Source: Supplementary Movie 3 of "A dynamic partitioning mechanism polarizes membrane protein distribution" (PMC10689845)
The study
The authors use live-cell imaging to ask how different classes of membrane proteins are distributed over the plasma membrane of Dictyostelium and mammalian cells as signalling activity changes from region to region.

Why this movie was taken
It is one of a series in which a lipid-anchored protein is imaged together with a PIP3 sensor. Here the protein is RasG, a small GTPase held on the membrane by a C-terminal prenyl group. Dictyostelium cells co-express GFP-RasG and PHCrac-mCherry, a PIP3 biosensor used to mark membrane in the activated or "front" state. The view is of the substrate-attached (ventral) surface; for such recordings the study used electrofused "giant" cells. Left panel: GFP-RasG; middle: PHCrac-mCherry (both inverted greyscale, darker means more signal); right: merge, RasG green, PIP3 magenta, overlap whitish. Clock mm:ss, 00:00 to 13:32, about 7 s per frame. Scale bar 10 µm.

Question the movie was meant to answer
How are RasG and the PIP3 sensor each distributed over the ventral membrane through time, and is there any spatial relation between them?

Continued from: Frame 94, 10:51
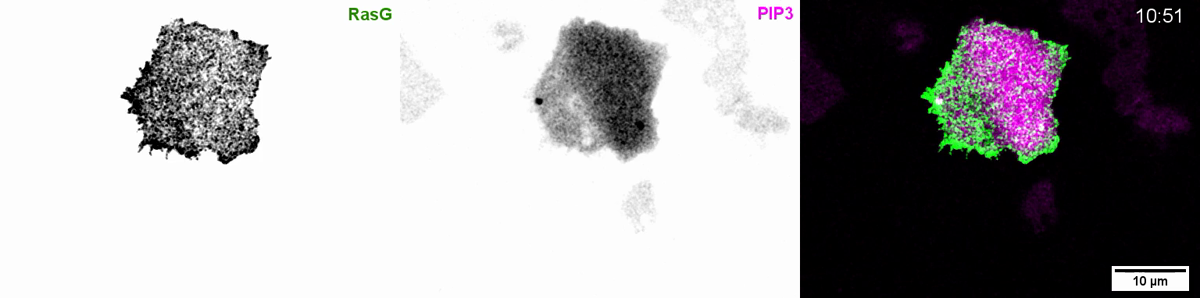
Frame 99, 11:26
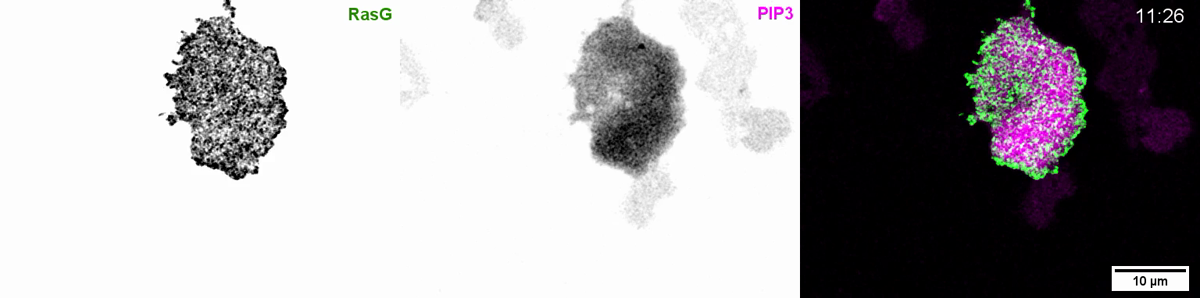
The cell shifts its PIP3-rich front toward the lower end while drawing in the flank that turned back-like by 10:51. That flank retracts about 6 µm, shedding RasG-bearing scraps, whereas the opposite side and lower end advance about 2–3 µm, again suggesting strong rear contraction. PHCrac remains broad until about 11:12, then falls across the upper interior by 11:19 to 11:26. This leaves a dense blunt lower lobe and a weaker band curving up the bulging side. PTEN is probably reclaiming the upper membrane as PIP3 production persists below; cytoplasm squeezed into the advancing lobe could contribute.

The inverse relation nearly collapses while the back-like flank is drawn in: by 11:05 RasG is only about 1.1 times denser on PHCrac-poor than PHCrac-rich membrane, against 1.5 at 10:51, because RasG rises under the front. It recovers only to about 1.2 by 11:26, with RasG rather dense in the upper region as PHCrac falls. RasG under a persisting front can therefore vary without PHCrac changing. Membrane beside the lobe's inner border is low in both, consistent with RasG lag.

The flank's sharp PHCrac spot disappears by 10:58 as its tip withdraws. A separate spot, overlapping RasG near the upper margin from 11:05, is probably a cup or vesicle.

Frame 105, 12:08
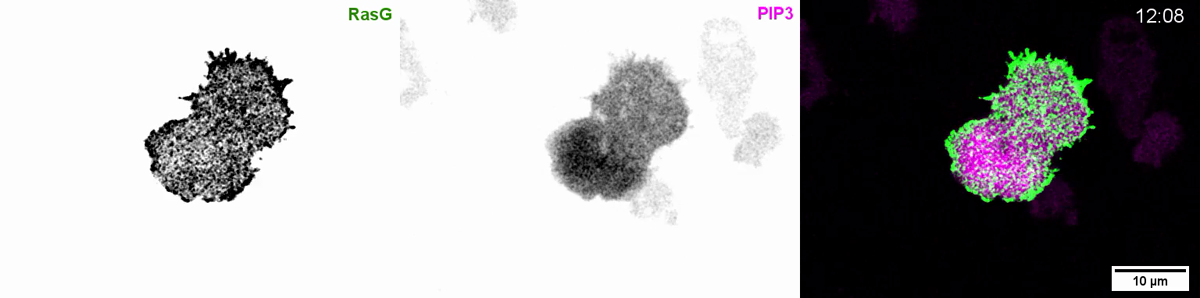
The cell completes the shift begun by 11:26, restricting its front to the lower lobe and turning the rest of the body back-like. PHCrac in the side band fades between 11:40 and 12:01, leaving a fairly even, intermediate level across the upper body, probably largely cytosolic baseline. The lobe pushes sideways, fastest between 11:40 and 12:01, and gains about 6 µm over the whole interval before stalling by 12:08, while the upper margin withdraws about 4–6 µm and a waist forms between them. PIP3 production probably persists in the lobe as PTEN reclaims the band and myosin II contracts the rear.

RasG thickens where the band fades, on membrane that stays broadly attached, and is densest in the spiky retracting fringe, where bunching may contribute. It is sparser in the lobe but still dots it. At 11:54 the lobe's leading tip is RasG-rich and PHCrac-poor, and PHCrac then fills in behind. Advancing edges look like this with the evenly spread receptor cAR1 as well, in a companion recording, so a thin, upturned edge leading the cytoplasm is the likelier reading. The sharp spot near the upper margin lasts until about 12:01, favouring a cup or vesicle over a brief ruffle.

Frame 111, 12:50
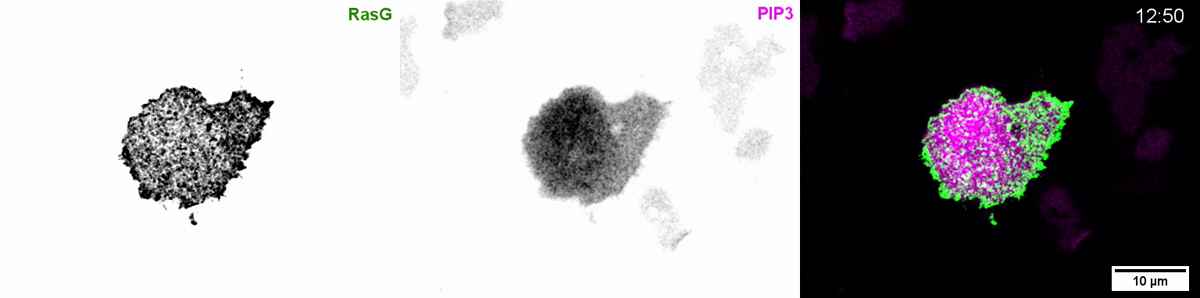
The cell consolidates its lower lobe into one broad, rounded front and reduces the old upper body to a tail. The tail withdraws about 5 µm, fastest up to about 12:36, while the front's free side gains about 3 µm and its PHCrac-rich area widens. Myosin II contraction probably again drives the rear, with cytoplasm pushed into the lobe adding to its signal. PHCrac fills a bulge beside the notch by 12:22, then the lower and lateral corners that extend RasG-rich rims by 12:29 round off. A brief projection from the lower flank collapses, leaving a RasG-bearing scrap.

RasG stays dense in the tail and sparser, though dotted, in the front, so the partial inverse relation holds. Bright patches high in both at 12:36, gone by 12:43, are probably ruffles or cups.

A small pocket at the front–tail junction stays low in both signals from about 12:29, shrinking by 12:50. Its sharp outline and persistence suggest locally lifted membrane, so RasG lag need not explain every such area.

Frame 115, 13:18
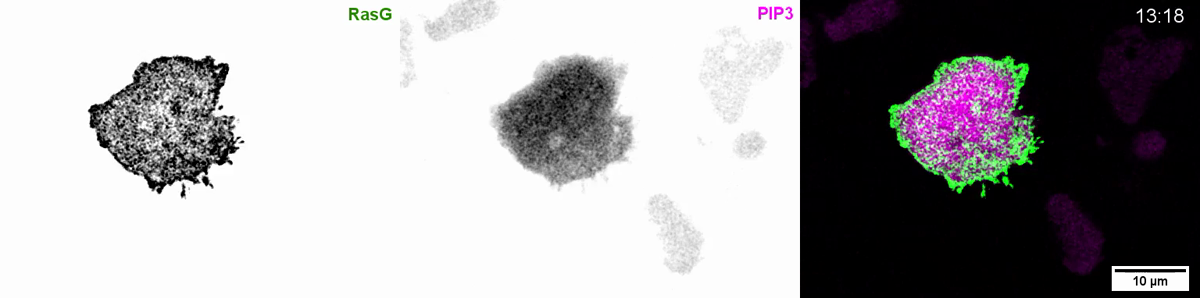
The cell swings its front away from its lower flank and hauls in its tail. The side and upper margins each advance roughly 4 µm while the lower margin retracts nearly 3 µm and turns spiky. The tail shortens slowly until 13:11, then collapses about 3 µm within 7 s into a jagged fringe. That sudden step looks more like adhesions giving way under myosin II tension than steady contraction, though neither is labelled.

RasG-rich, PHCrac-poor edges again lead, first at the side corner by 13:04, then along the upper margin, where a corner juts beside the notch by 13:18; as before, they probably mark thin membrane edges rather than sorted RasG. PHCrac weakens across the lower body, most clearly by 13:18, as PTEN probably reclaims it, and RasG thickens there on membrane still broadly attached. The inverse relation holds, but softly: RasG dots the whole PHCrac-rich area, so it is biased rather than excluded.

The pocket low in both shrinks and is no longer evident once the tail collapses, still consistent with locally lifted membrane.

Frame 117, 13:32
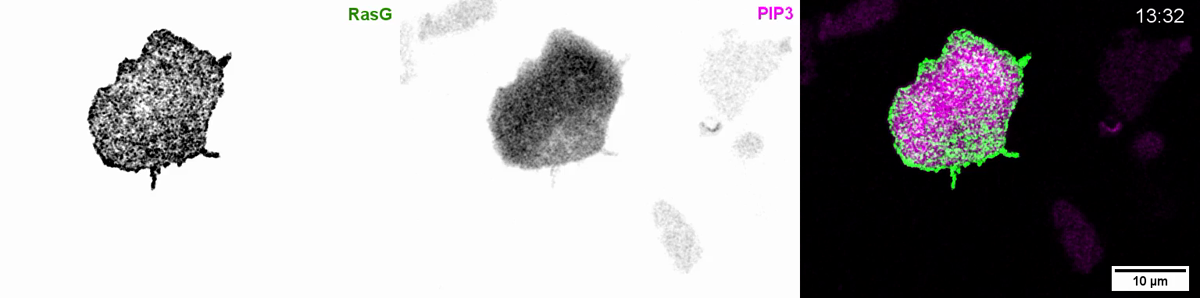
The cell continues swinging its front upward and absorbs its tail, ending with the PIP3-rich domain as a diagonal band. The upper margin advances about 3.5 µm, while the tail fringe shortens little by 13:25, then collapses about 3 µm within 7 s to one RasG-bearing strand. This second abrupt step again suggests adhesions releasing under tension. The notch straightens, and the corner beside it flares as a RasG-rich, PHCrac-poor fan, then withers to a spike, so not every thin leading edge is filled.

PHCrac strengthens toward the lower side corner, so the PIP3 loss noted at 13:18 stays confined to the tail-side lower flank. RasG is thicker there and sparser through the band, yet dots all of it: the movie ends with a biased, partial inverse relation, whose soft border still leaves room for a cytosolic contribution.

Beside a neighbour without visible RasG, a sharp PHCrac crescent appears at 13:32, probably a macropinocytic cup.

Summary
The ventral membrane of this Dictyostelium cell keeps sorting itself into PIP3-rich fronts and PIP3-poor, back-like regions. In other work, Ras/PI3K makes PIP3 and PTEN removes it (PMC6432713), while myosin II occupies the PIP3-poor, tail-like cortex (PMC3199247); none of these activities is labelled here. The cell draws its two lobes together by 00:42, then stretches along a new axis (01:24) and reverses its polarity by 02:55–03:30. Two opposed fronts form by 04:33 and collapse in turn by 05:57, as the attached area falls by a third. A surviving patch becomes a dominant front at 07:56, forms a continuous band at 08:24 and splits by 08:52–08:59; one front wins by 09:41. That front swings onto one flank at 10:51, is restricted to a lower lobe by 12:08, and ends as a diagonal band at 13:32. RasG stays on the membrane throughout, but thickens across attached areas that PHCrac leaves and thins where PHCrac arrives.

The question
Largely answered. RasG covers the whole ventral membrane but is biased away from PHCrac-rich regions. Away from the cell edge the relation is inverse in every frame, with RasG typically about 1.4–1.5 times denser on PHCrac-poor membrane. It is most consistent at 07:28–08:17, reaches about twofold at 06:11, when membrane lifting may contribute, and is weakest at 00:00 and 11:05 (about 1.15-fold). Where PHCrac disappears from membrane that stays attached, RasG rises by about 60%. In a companion recording the evenly spread receptor cAR1 rises only about 10% in such events and differs by about 1.1-fold between PHCrac-poor and PHCrac-rich membrane, so thickness or lifting alone does not explain RasG's bias. The separation is incomplete: RasG dots every front. PHCrac's soft borders allow some contribution from cytosolic sensor, and bunching may raise RasG in tails. The movie shows neither RasG activity nor what causes the sorting.

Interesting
First, RasG recovery lags PIP3 loss. Its half-rise follows PHCrac's half-fall by about 6–11 s in most of the movie and is complete about 20–30 s after PHCrac crosses its midpoint. Where PHCrac spreads into membrane, RasG is already thinning about 5–9 s earlier. The RasG-poor zone may therefore outlast and slightly precede PIP3, leaving membrane low in both (03:58, 09:55–10:02). Confidence is moderate, because the lag is about one frame and a pocket at 12:29–13:11 looked more like lifted membrane. Faster TIRF with an inert membrane marker, plus FRAP or single-molecule tracking, could test it.

Second, leading rims are RasG-rich and PHCrac-poor (03:37–03:51, 10:23, 11:54). The unsorted receptor cAR1 makes equally bright, PHCrac-poor rims, strongest where edges advance, so these probably report thin, upturned membrane rather than RasG sorting. Whether protrusion also begins before PIP3 accumulates remains open; active Ras, F-actin and a cytosolic volume marker together would test this.

Third, sharp PHCrac spots overlap bright RasG (02:20, 06:32–07:21, 10:51). Such spots are equally bright in cAR1, so extra stacked membrane in macropinocytic cups, folds or vesicles explains them without RasG favouring PIP3. Fluid-phase dextran uptake and z-stacks would test this.

